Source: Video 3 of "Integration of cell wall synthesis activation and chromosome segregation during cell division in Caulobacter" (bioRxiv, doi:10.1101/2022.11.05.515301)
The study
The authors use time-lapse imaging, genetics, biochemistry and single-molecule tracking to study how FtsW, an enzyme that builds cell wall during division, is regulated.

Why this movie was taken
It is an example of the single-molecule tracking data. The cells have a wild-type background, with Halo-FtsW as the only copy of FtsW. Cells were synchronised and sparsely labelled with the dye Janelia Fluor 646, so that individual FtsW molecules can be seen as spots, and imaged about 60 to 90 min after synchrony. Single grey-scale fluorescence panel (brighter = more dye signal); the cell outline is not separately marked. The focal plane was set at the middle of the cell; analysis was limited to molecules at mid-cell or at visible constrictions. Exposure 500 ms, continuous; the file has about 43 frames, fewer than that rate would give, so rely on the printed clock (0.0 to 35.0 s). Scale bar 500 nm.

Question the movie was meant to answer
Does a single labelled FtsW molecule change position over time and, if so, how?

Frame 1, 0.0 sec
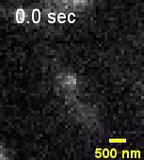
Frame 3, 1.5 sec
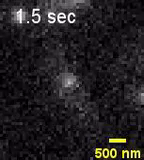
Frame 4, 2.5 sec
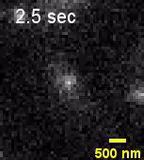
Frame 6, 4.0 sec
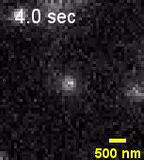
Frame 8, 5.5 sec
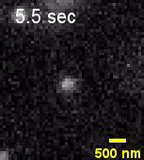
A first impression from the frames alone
Diffuse FtsW signal shifts from one half of the cell to the other, past the docked FtsW, before it disappears. The haze does not simply fade. At 0.0 to 0.5 s it lies mainly in one cell half, up to about 1 µm from the spot. By 2.5 to 3.0 s that half is fainter and the haze is clearer on the opposite side of the spot. By 4.0 to 5.0 s little remains, while the spot persists. Uniform bleaching or fixed autofluorescence should fade in place. Inference: one or a few unbound FtsW molecules diffuse along the membrane, pass the division site without being captured, and then bleach or leave focus. If so, the inner membrane is still continuous across the site, and arriving there is not enough for FtsW to join the complex. My earlier notes treated the haze as one band that cleared.

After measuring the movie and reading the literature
Unbound label drifts to and past mid-cell
In one bacterial cell, a faint blurred signal about as bright in total as the one tracked FtsW molecule leaves one cell half within about 2.5 seconds, mostly towards the middle and partly into the other half, before it goes out, as expected of roughly one unbound labelled molecule wandering in the cell.

FtsW must reach the division site before it can build septal wall, and unbound FtsW should wander in the inner membrane. The long exposures chosen to follow slow, bound molecules blur such wanderers into haze. Video 3 seems to catch one, but this is one event in one cell, and the tests that would settle it (no-dye and free-Halo controls, fast tracking, raw data) cannot be run here.

The first reader is partly right. The paper's brightfield panel gives the missing outline and, scaled by eye, places both patches in one cell about 3.1 µm long. Between 0 and 2.5 s the lower zone falls from 24.9 to 9.3 thousand units while total light stays at 62-65, so light moved before it was lost. But the main destination is mid-cell (+8.8); the far zone gains only 4.1 and never holds more than about a third of the starting haze. 'Shifts from one half to the other' is too strong: it moves to mid-cell and partly past it. The total then drops by about one bound molecule's light, over 2-3 s instead of in one step, and the spot's own light does not double.

In the one Video 2 cell (hyperactive FtsW), the outer zones swing in opposition with 5 reversals at a nearly steady total (r = -0.83; p = 0.05, the floor of that test). The one Video 4 cell shows no haze, so haze is not an obligate feature of a cell.

A mobile labelled population is well supported (0.9). That it is membrane FtsW (0.65) and that one molecule crossed completely in Video 3 (0.35) are inferences with evidence against them. At published diffusion rates only 1-2% of simulated molecules cross within 1.5 s. Simulations do not exclude fast cytosolic label, and Video 2's swings are smaller than most diffusion settings predict. Several dim molecules, or a brief stop at the site before bleaching, also remain possible. Membrane continuity is expected in a cell without deep constriction and was not tested; one possible pass says little about whether arrival is sufficient.

The paper does not discuss the haze. It analyses only mid-cell molecules, filters out broad spots, and its plots and model contain only division-plane states, although its projections show haze. Free septal synthases outside the septum have been tracked in E. coli, B. subtilis and S. pneumoniae (PMC7840769). What is left as new is the species and one glimpse of light reaching an occupied site. Fast imaging of these strains would count captures against passes.

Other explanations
1) Fading in place (bleaching, autofluorescence): out as the whole story, since upper and middle rise while total is flat; under 3%. 2) Two or more dim molecules, one lower fading while others come into focus nearer the middle: fits the slow loss; the flat total would be a coincidence, though it rests on 4 frames; about 20-25%. 3) Haze joins the division site and then bleaches there: mid-cell light rises by 8.8 thousand for about 3 s, so a brief stop at the site is not excluded, but spot-fit light does not double (18-30 thousand before, 21-27 after); about 15%. 4) Cleaved cytosolic Halo or free dye: should fill the cell within one exposure (inference), yet haze is lopsided in two successive frames; simulated likelihood for Video 3 is as high at D = 6 as at 0.01-0.1, so not excluded; about 20%. 5) Patches in different cells: contradicted by the outline. 6) Drift, display or codec: control strips steady, but the codec may smooth timing; under 5%. Rivals 2-4 overlap.

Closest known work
Nearest: PMC7840769 (opened), fast tracking of free FtsI, PBP2b and FtsW outside the septum in E. coli, B. subtilis and S. pneumoniae (D = 0.041, 0.038, 0.028 µm2/s). Same kind of enzyme in the same unbound state. Left as new: Caulobacter, and one cell in which light moves to and partly past an occupied division site. PMC6386697 (opened): pneumococcal bPBP2x moves diffusively round the cell while other molecules attach to septa. PMC9525312 (opened): FtsN diffuses in and out of the septum; long exposures filter out diffusing molecules. PMC10994842 (opened): diffusive PBP2B outside the ring. PMC10390529, PMC10994846, PMC5607218 (opened): nothing closer in the passages read. None found for Caulobacter FtsW; the search covers open titles and abstracts only.

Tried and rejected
Diffusion coefficient from half-cell swings: not identifiable. Counting molecules by single-frame steps: losses span several frames. Half-cell measure in Video 4: contaminated by bright neighbours. My first reading, haze mainly into the far half: withdrawn after the three-zone test. Stable capture: spot peak rises from 95 to about 150 as its width shrinks, integrated light roughly unchanged.

